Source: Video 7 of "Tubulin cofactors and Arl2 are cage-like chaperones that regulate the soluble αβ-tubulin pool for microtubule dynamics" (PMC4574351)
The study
The authors reconstitute complexes of tubulin cofactors (TBCC, TBCD, TBCE) with the small GTPase Arl2, study their structure and GTP hydrolysis, and test in living budding yeast (Saccharomyces cerevisiae) what a change in Arl2 does to microtubules.

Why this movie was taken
The yeast version of Arl2 is called Cin4. The Q73L mutation is designed to block GTP hydrolysis and hold the protein in its GTP-bound state. These cells (strain yJM1375) make cin4-Q73L all the time from its normal chromosomal locus; companion movies show wild type cells and cells given a short pulse of the mutant protein. Microtubules are labelled with Tub1-GFP (tubulin, shown in grey). The cells come from an asynchronous growing culture. Single panel; each frame is a spinning disk confocal composite of 13 planes 400 nm apart, taken every 4 s for 10 min (clock printed, 0 to 600 sec). No scale bar is visible in the frames seen.

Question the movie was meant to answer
How many microtubules do cells with cin4-Q73L have, and how do their astral microtubules change in length over time?

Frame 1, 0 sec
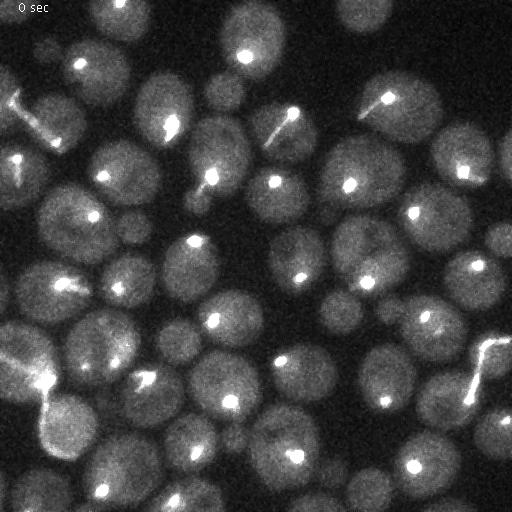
In budding yeast, microtubules grow from spindle pole bodies embedded in a nuclear envelope that stays intact through mitosis. Nuclear microtubules build the spindle, while a few astral microtubules probe the cytoplasm, growing and shrinking at their plus ends to find the bud and position the nucleus. This depends on a supply of αβ-tubulin dimers, which the cofactors and Cin4 (Arl2) help assemble and maintain. Locking Cin4 in its GTP state should stall that cycle, so the experiment asks whether continuous cin4-Q73L leaves cells with fewer or less dynamic microtubules.

At this moment most cells concentrate Tub1-GFP in one compact focus, probably a pole body with short nuclear microtubules or a short spindle, and many show no distinct astral microtubule. Several others carry a single obvious one, including a small-budded cell whose microtubule reaches into its bud. The mutant can therefore still polymerize tubulin, and a few cells have long arrays: one spans a mother and bud with a bright pole at the mother end, as expected for an anaphase spindle. The diffuse haze is probably largely unpolymerized tubulin. Astral microtubules lying over the bright foci could be missed, and one time point cannot reveal dynamics or, without wild type, a deficit.

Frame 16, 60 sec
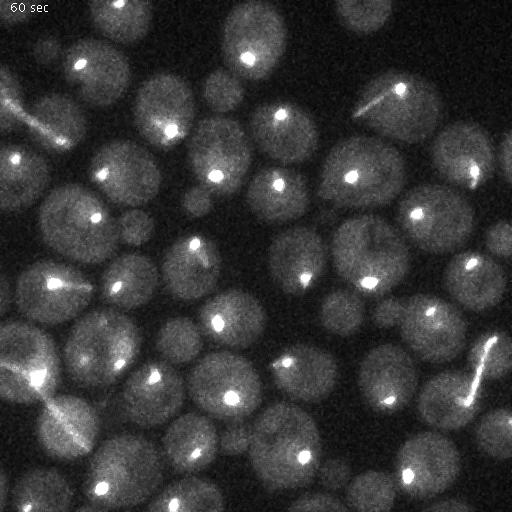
Astral microtubules in these mutant cells still switch between growth and shrinkage, so locking Cin4 in its GTP state has not frozen the plus ends. In several cells the single astral microtubule is lost within the minute. The one reaching into the small bud is gone by about 12 sec. Another keeps its length until about 32 sec, then shortens back to its pole by 60 sec, a pattern that fits catastrophe. A third cell extends two microtubules into a V, then loses most of both. Growth also occurs: one microtubule lengthens with its tip at the cortex while its pole moves inward, probably pushed by polymerization.

The anaphase spindle persists and straightens as the bent microtubule beyond its bud-side pole, probably astral, disappears. In the large-budded pair, the spindle starts close to the neck while its bud microtubule lies bowed along the bud cortex. That microtubule lifts off and is straight across the bud by about 32 sec, and the spindle backs away from the neck by 40 before returning by 60. This fits a loss of lateral cortical pulling, though the return shows that other forces also move the spindle. Most cells now show no long astral microtubule, but only wild type can show whether loss is unusually frequent.

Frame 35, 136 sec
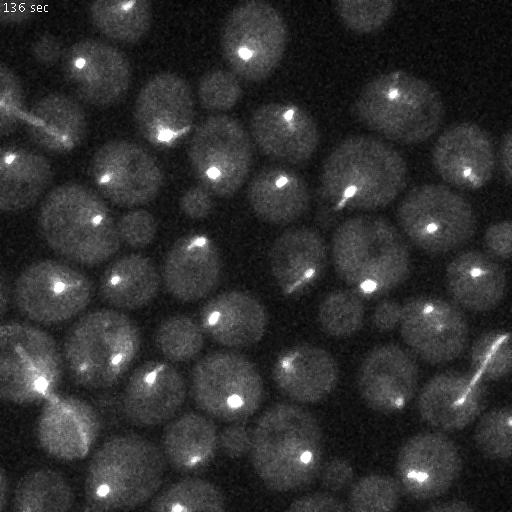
Astral microtubules in the mutant keep cycling, and cells that lost theirs can grow another, so Cin4-Q73L has not exhausted the polymerizable tubulin. The long microtubule at one cortex persists through 84 sec, is shorter at 96 and gone by 112, fitting catastrophe. A neighbour nearly loses its short microtubule by 84 sec, extends one along the cortex by 96–112, then shortens it by 136. Another grows steadily from about 84 sec. These cells mostly show one clear astral microtubule at a time, so a single shrinkage can leave the pole without a visible cortical link. In a cell with a neighbouring tiny bud, the pole moves toward that side as a short microtubule appears, possibly through cortical capture and pulling.

The anaphase spindle regrows a bent microtubule beyond its bud-side pole at 64–88 sec, loses it by 96, and extends another by 128–136. Between these episodes, at about 100 sec, the spindle itself is no longer than it was at 24–32, so the apparent lengthening is mostly astral growth and its elongation has nearly stopped. In the large-budded pair, the bud microtubule swings onto the lateral cortex by 100 sec as the spindle edges toward the neck, fades by 116, and is clear again by 124–136.

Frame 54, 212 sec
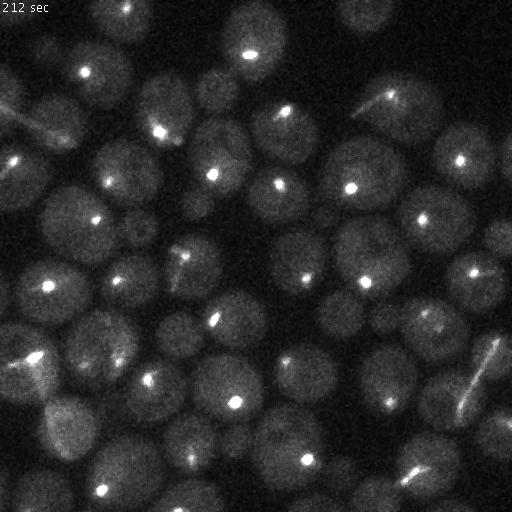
Slow growth followed by quick collapse shows dynamic instability at work in the mutant. One cell's astral microtubule lengthens until about 188 sec while its pole shifts away from the tip, remains long at 200, then is a stub by 212 with the pole back near its starting place. Growth probably pushed the pole away from the cortex, and catastrophe released it. Another cell loses its long microtubule between 148 and 176, and the microtubule pointing toward a tiny bud is gone by about 160.

A microtubule can also draw its pole along. One cell extends a long microtubule to a distant cortex by 184–200, and the pole then starts to move inward along it as a second arm appears on the other side. This fits cortical pulling from the attached tip or pushing by the new arm. Two arms coexist here, so one microtubule per cell is not a strict limit. Elsewhere a microtubule pivots about its pole before reaching the cortex by 212, probably searching.

In the large-budded pair, the bright spindle focus retreats from the neck as a mother-side microtubule swings toward the lateral cortex, suggesting pulling or a shifted force balance. The bud microtubule sweeps across and dims against the opposite cortex. The anaphase spindle persists without clear further elongation.

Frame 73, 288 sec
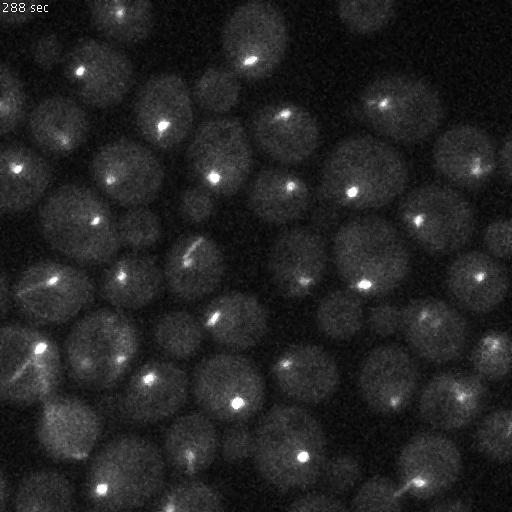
Two cells dismantle their elongated anaphase spindles, as expected at mitotic exit, so constant Cin4-Q73L does not prevent this transition. In the clearest pair, the spindle still joins mother and bud at 248 sec, is fainter through its middle at 264, and by 276 has separated into two poles. Each pole carries short arms by 288, probably astral microtubules with perhaps some spindle remnants. Loss begins where interpolar plus ends would overlap, suggesting midzone disassembly followed by depolymerization toward the poles. A second spindle, joining two cells at the field edge, thins and disappears over the same period.

Astral microtubules keep cycling and moving the poles. In the cell with two arms, the pole travels about a third of the cell's width along its long microtubule by 232 sec while that microtubule shortens to nothing, fitting end-on capture and shrinkage at the cortex. The other arm is not lost: it lengthens as the pole moves away, still reaching the cortex near the pole's old position through 288. The pole rebounds partway by 248. Another cell grows a microtubule from a stub at 212 to the opposite cortex by about 276, and it then persists. A long one elsewhere shrinks over 30–50 sec. In the large-budded pair, the mother-side microtubule swings around while staying long.

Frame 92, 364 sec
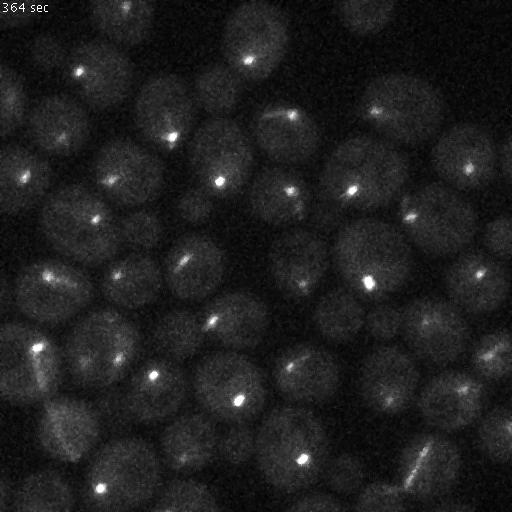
A budded cell enters anaphase here, so constant Cin4-Q73L still permits a short spindle to elongate as well as the later disassembly. At 288 sec its compact spindle lies near the neck with an astral microtubule reaching toward the bud. By 328 it is a rod, and by 364 a thin straight bar crossing most of the mother with one end at the neck. Interpolar microtubules are probably sliding apart and growing at their plus ends; spindle tilt could hide some of the early length.

In the large-budded pair, the bud microtubule lies curved along the bud cortex at 292–304 sec, and the spindle lurches about halfway to the neck as its mother-side microtubule shortens, then backs off by about 336. In other yeast, lateral sliding of this kind is the hallmark of dynein pulling from the bud cortex (PMC6080947); here dynein itself is not seen.

Astral microtubules keep turning over. In the cell whose pole moved inward, the remaining long arm bends at the cortex through 312, collapses to a stub by 328 and remains short until at least 352. Another cell loses its arm by about 304, then extends one in the opposite direction. A third grows a long cortical microtubule by 364.

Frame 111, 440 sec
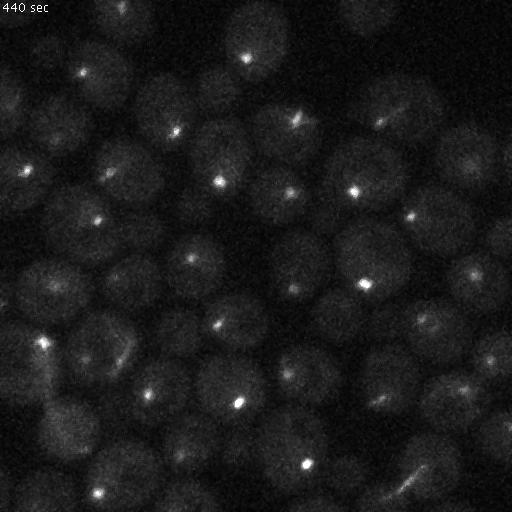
The anaphase spindle stays in the mother, swivelling with one end held at the neck. The bar spans the mother until about 388 sec; from 392 a thin, flexible extension runs from its neck end into the bud, and by 404–416 it bends sharply along the bud surface while the bar stays straight. The extension is therefore probably an astral microtubule from the bud-side pole. The bar looks shorter by 432–440, more likely from tilt than from shortening.

In the large-budded pair, the bud microtubule again wraps along the bud cortex, from about 392 to 424 sec, as the spindle lurches toward the neck at 400–416; the spindle has recoiled by 440. This second pairing of lateral contact with movement strengthens the case for transient cortical pulling, perhaps by dynein, without stable capture.

Elsewhere, one cell grows a long microtubule by 388–400, then loses most of it by 428 as its pole moves about a third of the cell's width in that direction, fitting shrinkage coupled to a cortical attachment. Another long cortical microtubule collapses by about 392, whereas a neighbour of the large-budded pair extends one that persists from 400. A few foci fade, possibly by leaving the imaged depth.

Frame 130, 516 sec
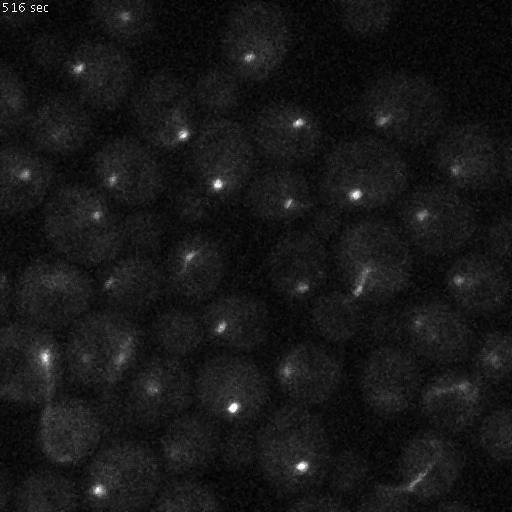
A second budded cell enters anaphase, showing that spindle elongation under constant Cin4-Q73L is not a one-off. Its bright spindle is compact beside the neck at 452 sec, begins stretching by 464 and is a distinct rod by 480–492, probably as interpolar microtubules slide apart. It then lengthens little by 516. Loss of brightness fits the same microtubules being spread out, though tilt and bleaching may contribute.

The earlier anaphase spindle swivels while still engaged at the neck and ends with a faint bent extension toward the bud, so its partitioning looks incomplete.

Astral microtubules still cycle. One curves along the cortex by 492, persists at 504 and is gone by 516, fitting catastrophe. Another cell grows one across most of its width by 504–516, while a compact focus sprouts two short arms by 516. In the large-budded pair, the spindle again approaches the neck, backs off slightly and returns without crossing.

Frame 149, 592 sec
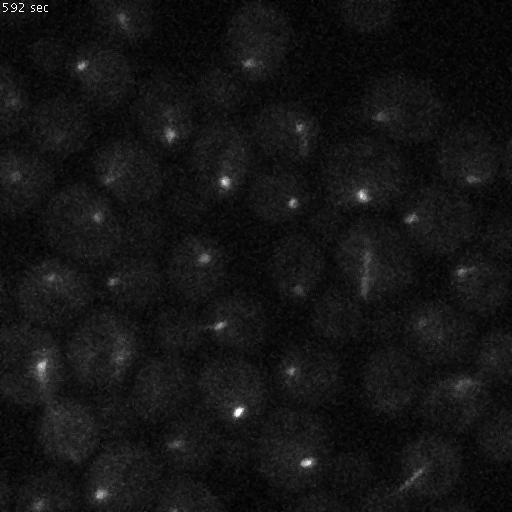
The second anaphase spindle resumes elongating under constant Cin4-Q73L. It lengthens slowly through 568 sec, then stretches further by 592 into a thin bar spanning much of the mother, probably as interpolar microtubules slide apart. It swivels as it grows but has not clearly entered the bud. The earlier anaphase spindle also stays in the mother near the neck, and the bent extension toward the bud is gone by about 536 while the bar persists, as expected for an astral microtubule that shrinks back. The half of the bar farther from the neck thins and fades after about 550, leaving a shorter visible bar by 568–592; tilt and bleaching could explain this as well as real loss of spindle microtubules.

In the large-budded pair, the spindle dips toward the neck at 528, recoils by 568 and returns by 592, its microtubule reaching the neck during the recoil; force is evidently still not sustained.

Astral microtubules keep turning over. One cell's arms shrink to a focus by 540, another's microtubule extends through 552 then collapses by 568, and two cells grow new ones by 580–592. Most cells show none or one distinct microtubule, occasionally two; judging a deficit needs the wild type movie.

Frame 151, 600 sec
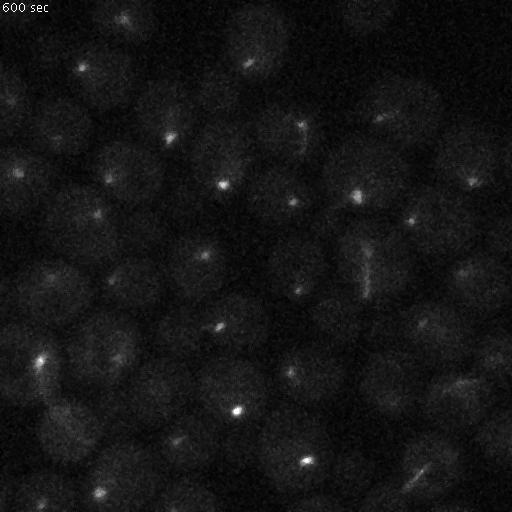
Little changes in these last 8 sec, and the mutant cells are still dynamic at the end. Both anaphase spindles persist as thin bars without clear further elongation, so neither has yet partitioned or clearly begun to break in the middle. In the large-budded pair, a faint microtubule runs from the spindle through the neck toward the bud at 596 sec, while the bright focus edges back into the mother. Contact with the bud side therefore still does not produce a sustained pull, though the shift is small.

One cell's astral microtubule remains long, while another loses its short arm by 596, probably by shrinkage, although tilting out of view is possible.

Over 10 min, constant Cin4-Q73L has allowed growth, catastrophe, regrowth and anaphase elongation. Bleaching has cut Tub1-GFP to about a third of its starting brightness, so a slow loss of microtubules could not be told from fading. Cells usually show none or one distinct astral microtubule, which is compatible with a limited tubulin supply, but whether numbers or growth are reduced must be measured against wild type.

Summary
Budding yeast grow nuclear spindle microtubules and cytoplasmic astral microtubules from spindle pole bodies, drawing on a tubulin supply that Cin4 and the cofactors help maintain. With GTP-locked Cin4 always present, these cells still polymerize Tub1-GFP. Most show one compact focus and few astral microtubules, which grow, touch the cortex, shrink and regrow. One cell's microtubule lengthened until about 188 sec, probably pushing its pole away, and was a stub by 212; others collapsed within roughly 10–50 sec, two of them drawing their pole along (200–232 and 400–428 sec).

Mitosis also proceeds in part. Two anaphase spindles present at 0 sec persisted with little clear elongation, then disassembled by about 276–288, one visibly parting in its middle. Two other cells began anaphase near 328 and 464–492, but both spindles still lay in the mother at 600. In a large-budded pair, the spindle moved repeatedly toward the neck (about 300, 400–416, 528 and 592) without crossing. Tub1-GFP fades to about a third by bleaching, so late, faint microtubules are easier to miss.

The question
The mutant has fewer and shorter visible arrays than wild type. Most mutant cells show no distinct astral microtubule or one, occasionally two. Measured the same way in one field each over the first two minutes or so, about 27% of mutant foci carried a bright extension longer than about a quarter of a cell diameter, against about 69% in the companion wild type movie, and bright tubulin structures covered about half as much of the cell area (5% against 9%). These measures include spindles, miss very faint microtubules and are not single microtubule counts, but wild type cells also plainly show thicker arrays and more V-shaped pairs by eye.

Mutant lengths are not frozen: microtubules grow over tens of seconds, sometimes across most of a cell, persist briefly, then shorten to a stub (188–212, 312–328, 504–516 and 552–568 sec). Some cells regrow one in another direction. I did not measure rates or catastrophe frequency, and there is no scale bar, so whether the deficit comes from less nucleation, slower growth or shorter persistence remains open.

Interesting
1. Twice, as the large-budded pair's spindle lurched toward the neck and recoiled (about 300 and 400–416 sec), its bud microtubule lay along the bud cortex. Lateral sliding of this kind marks dynein pulling in other yeast (PMC6080947), so sparse microtubules may give contact too brief to carry the spindle through. Confidence is moderate for the pairing and low for the cause, because cortical contact also occurs without movement. The two anaphase spindles that stay in the mother are weaker evidence: a wild type anaphase spindle in the companion movie also lies mostly in the mother for over 100 sec. Dynein and bud-neck markers in many cells of both strains would test this.

2. After one spindle disassembles by 276, both cells carry short astral arms, and the mother later grows a long curved array at about 484–530. Tubulin released from the spindle may feed the early arms if supply is limited, but the long array comes some 200 sec later, too late to link simply to that release. Confidence is low, since astral growth is also regulated at mitotic exit. Photoactivated spindle tubulin could test it.

3. Poles move in both directions: away from a tip growing against the cortex (to 188 sec), and toward a tip that shrinks there, by about a third of the cell's width (200–232 and 400–428 sec). One microtubule may thus be enough to push or pull a nucleus. The movements are clear, but the forces are inferred. Plus-end and nuclear envelope markers in dynein mutants would separate pushing from pulling.

